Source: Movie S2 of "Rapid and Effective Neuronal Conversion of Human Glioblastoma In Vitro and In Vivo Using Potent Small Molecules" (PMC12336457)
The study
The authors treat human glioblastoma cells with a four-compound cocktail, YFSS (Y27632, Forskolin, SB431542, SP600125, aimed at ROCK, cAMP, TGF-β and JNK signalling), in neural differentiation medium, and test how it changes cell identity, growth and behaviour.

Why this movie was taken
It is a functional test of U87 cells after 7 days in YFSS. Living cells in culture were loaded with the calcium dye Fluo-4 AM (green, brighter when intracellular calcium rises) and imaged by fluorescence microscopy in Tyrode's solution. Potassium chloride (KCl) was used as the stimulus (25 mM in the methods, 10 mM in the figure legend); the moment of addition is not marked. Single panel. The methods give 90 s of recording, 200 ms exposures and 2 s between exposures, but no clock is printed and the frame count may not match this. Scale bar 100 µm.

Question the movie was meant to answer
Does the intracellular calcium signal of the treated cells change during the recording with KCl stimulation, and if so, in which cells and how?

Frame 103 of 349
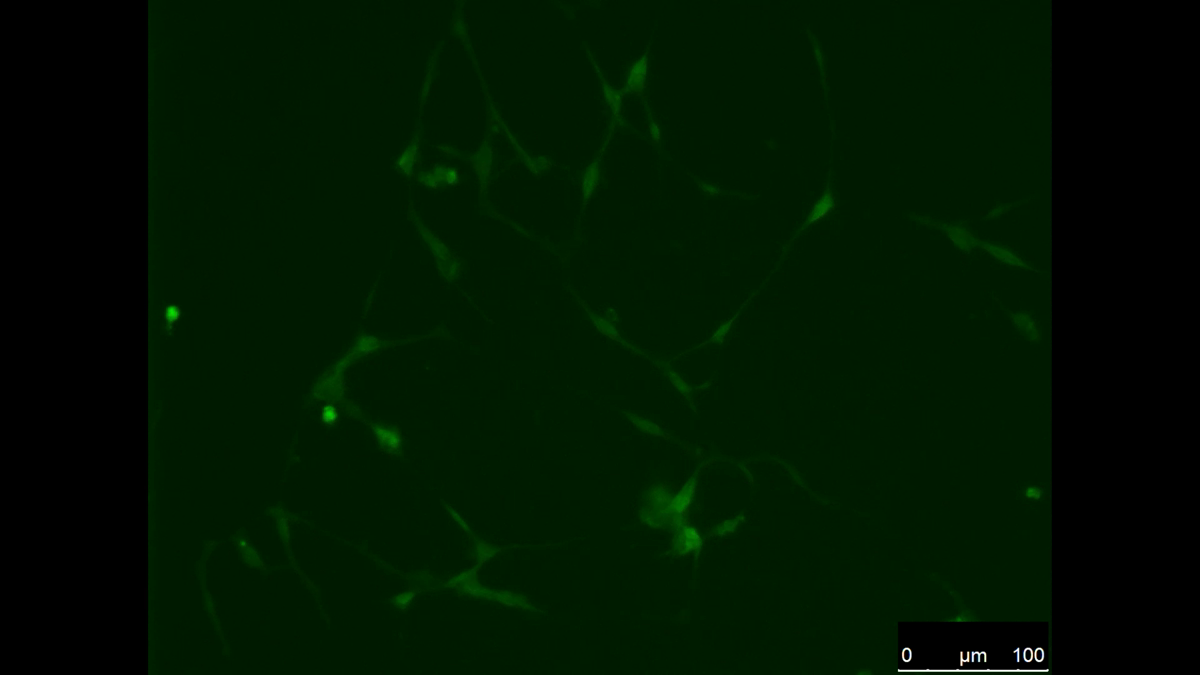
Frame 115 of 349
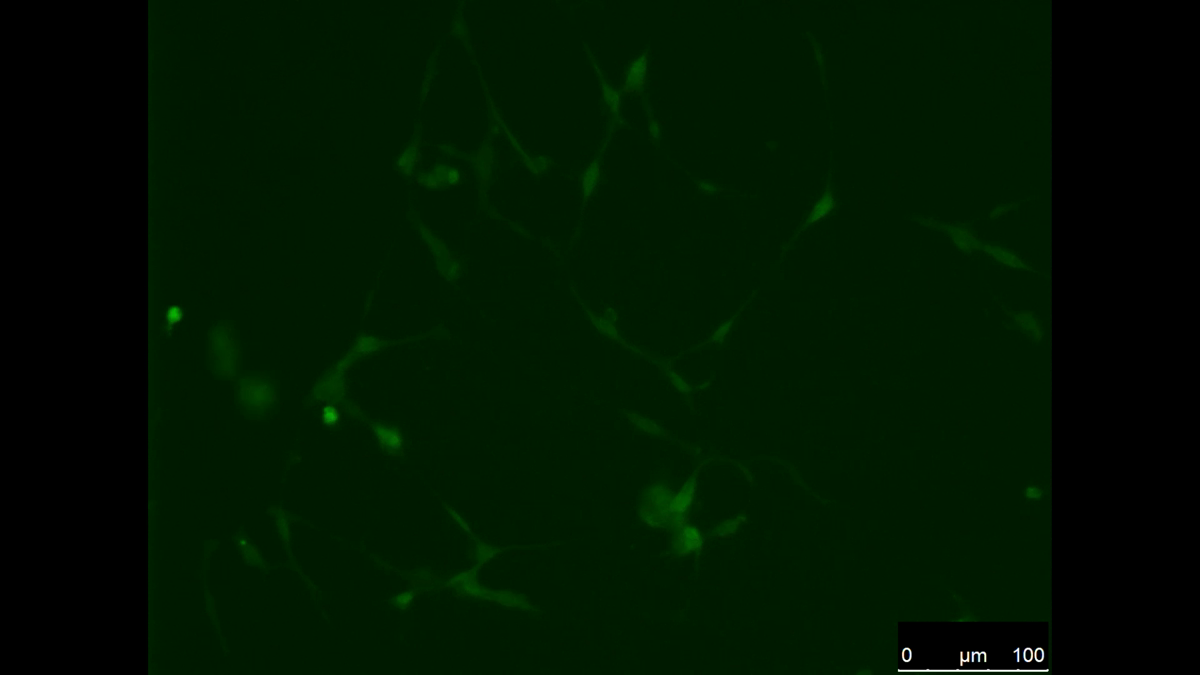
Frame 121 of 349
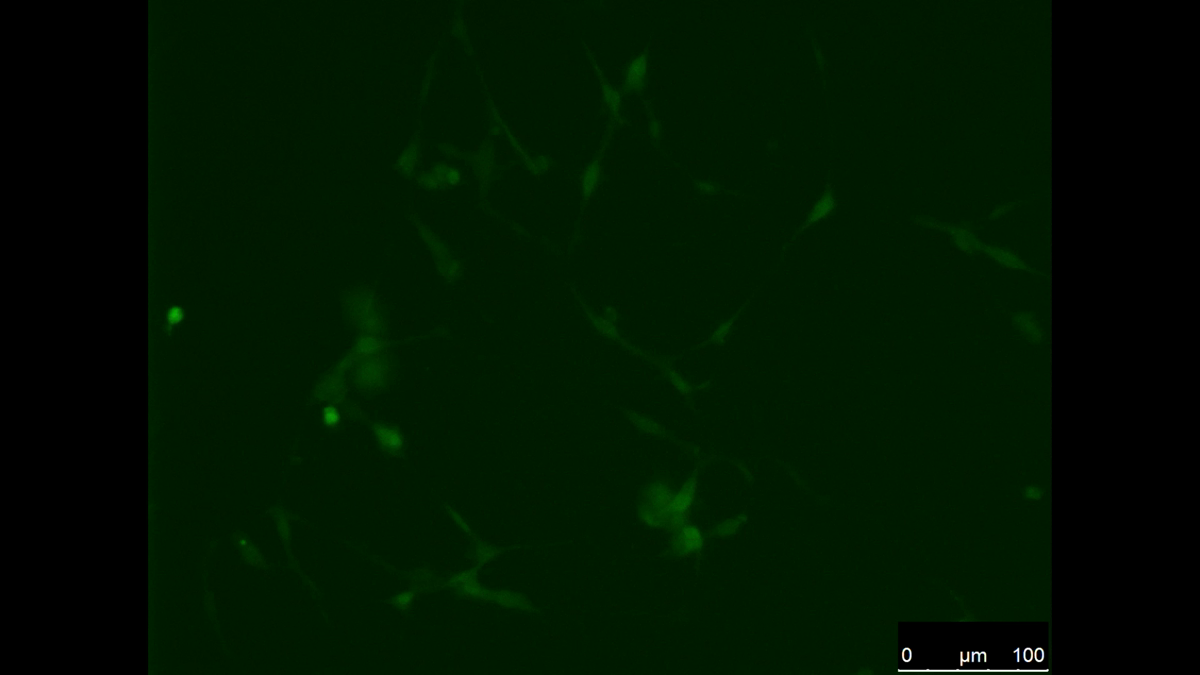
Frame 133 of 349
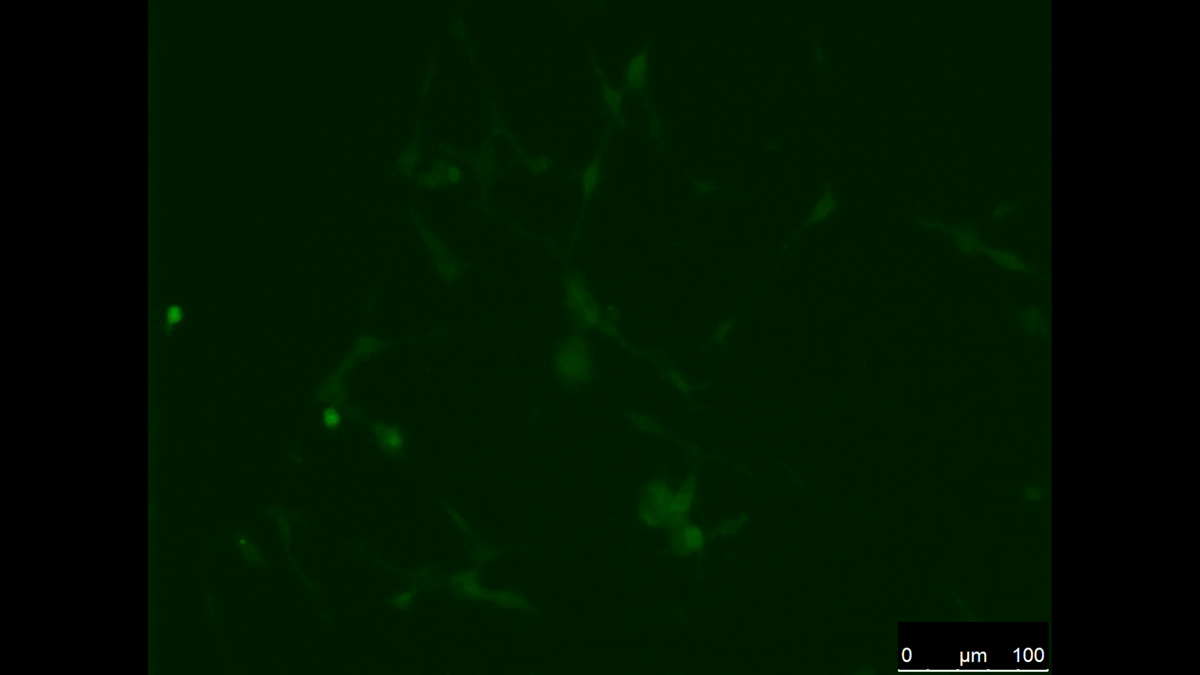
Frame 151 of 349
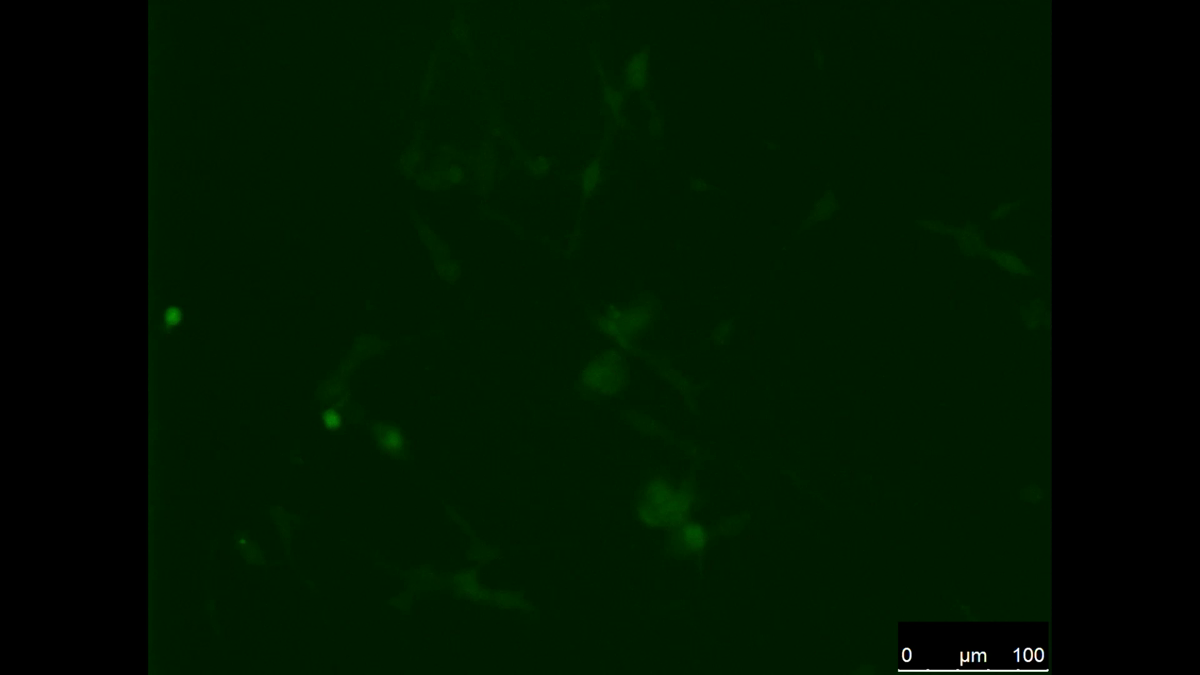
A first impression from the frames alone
A second bout of flow coincides with the steepest Fluo-4 fall. Frames: the first loose cell slows steadily, with jumps of about 85, then 55, then 25-30 µm per picture, and leaves by frame 103. A floating pair is still at the edge at frames 109-113, then moves about 65-100 µm per picture between 115 and 133 and nearly stops by about 139-145. The attached cells lose most of their signal, and their sharpness, in this same window. Inference: the bath may have been disturbed a second time (second addition, pipette withdrawal or dilution), so the fall may be imposed by removal of stimulus or by refocusing rather than by the cells' own calcium clearance. The pair may simply ride higher, in faster fluid.

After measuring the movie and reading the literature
Calcium fall does not need second fluid push
Two blurred floating cells do cross the view while the treated tumour cells' calcium signal fades, but in 27 of 28 measured cell regions the fade had begun before they were first seen, and a second movie without drifting cells fades along almost the same curve.

What cannot be tested comes first. No handling log, clock or addition without potassium is available, and no drifting particle near the dish floor could be followed through frames 121-133. A second bath movement is therefore judged unlikely, not disproved.

When potassium chloride reaches these glioblastoma cells, their Fluo-4 signal rises and then fades. The first reader saw a pair of loose cells cross during the fade and asked whether a second push of fluid, or a refocus, caused it.

The pair is real. It appears at the left edge in frame 109, moves 88, 66 and 70 µm per picture, and halts beside the central spindle by 139-145. Its apparent pause at 109-113 is one picture held for several frames, so no standstill was recorded from which a second flow could start. It is blurred throughout, suggesting that it rides above the cells in faster fluid (inference).

Near-floor markers give no sign of a renewed push. The first loose cell slows from 84 to 19 µm per picture. A small tracer falls to 16 by frame 109 and meets a cell at 115. A round cell at the left edge barely moves while the pair passes.

The fade does not start with the pair. Of 28 attached cell regions, 27 had fallen below 90% of peak before it was seen, and the median region had lost 39% of its transient. Against this, 16 of 28 fell fastest during the crossing, and the fall was then 1.24 times quicker. Most of that is the ordinary shape of the curve: the steepest step lies close to half-fall in 26 of 28 regions here and 28 of 30 in Movie S3, where no drifting cells were found. With a shift and an 11% stretch, the pooled curves of both movies agree within about 2% of the transient from frame 73 to 145. The per-region late/early ratio is slightly higher here (1.24 against 1.07), so a small extra effect is not excluded.

Focus does not explain the loss. Blur of 8-10 pixels would leave 87-92% of the wide-area signal; 39% remained at frame 145. Measured softening equals about 1.4 pixels, and S3 softens too.

Figure 1M plots this fall after a single potassium arrow; floating cells and flow are not mentioned in the passages read. Spontaneous Fluo-4 decay in maintained high potassium is known in neurons (PMC4747524).

The coincidence is genuine but uninformative. One addition, one dying flow and an ordinary transient suffice. What causes the decay, and whether flow contributes to the rise, remain untested.

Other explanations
1. Real second bath movement at 109-133, incidental to the fall (about 12%). For: pair at 66-88 µm/picture after near-bed objects had slowed to 16-20. Against: edge round cell does not advance, tracer slows to 115, no background flash like S3's, attached cells shift only 1-3 px and gradually. Needed tracers at 121-133 are missing.
2. That movement imposed the fall by dilution or KCl removal (about 4%). For: 16/28 regions steepest in the window, S2 late/early 1.24 against S3 1.07. Against: 27/28 already falling; pooled shape matches S3 within 0.02 through the window. Caveat: an unseen similar handling step in S3 would defeat this control.
3. Refocusing produced the fall (about 2%). Against: integrated loss far exceeds what blur gives; softening is about 1.4 px. S3 also softens (0.58 to 0.53). JPEG simulation did not reproduce the softening, so mild real defocus remains possible as a side effect.
4. Bleaching as main cause (<1%). Against: baseline nearly flat before 31; the fall is S-shaped. Slow bleaching may explain part of the late decline.

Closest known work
Nearest: PMC4747524 (opened): Fluo-4 loaded sympathetic neurons held in 80 mM K+ peak and then decay slowly by themselves, and a solution change alone (to Ca-free Tyrode's) gave no significant change. Same: K+-evoked Fluo-4 rise and unaided decline. Differs: real neurons, perfusion, higher K+, 30 s, decay less complete.
PMC12336457 (opened, source): plots this same transient.
PMC7711227 (opened): review; sustained KCl can inactivate channels, yet can also raise calcium chronically, which goes against a full decay being automatic.
PMC5610203 (opened): medium displacement releases ATP from many cultured cells including glial and astrocytoma cells; bears on the rise, not on this fall.
PMC9131277 (opened): another glioblastoma-to-neuron conversion, no KCl imaging in passages returned.
PMC6401026, PMC12839642 (openings only).
Left as new: nothing biological; only the check that the pair and the fall coincide without evident cause.

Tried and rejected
Whole-field sharpness over mean: contaminated by saturated round cells; repeated with them masked. Rectangular per-cell boxes: disturbed by compression patches at 61, 109-115 and 151; replaced by outlined regions, where 3 of 28 regions still have their steepest step at a spurious 151-157 step and one region at 61-67. Window centroid of the tethered round cell suggested a large swing, caused by a brightening neighbour. JPEG simulation raised rather than lowered fine/mid contrast. Phase correlation failed on library version, replaced by template matching. Tracer search in S3 found only flicker at fixed positions; the same map shows both floaters in S2. Slowly moving debris in cell cluster B nearly stops by 109, not used as a main marker because it touches cells.

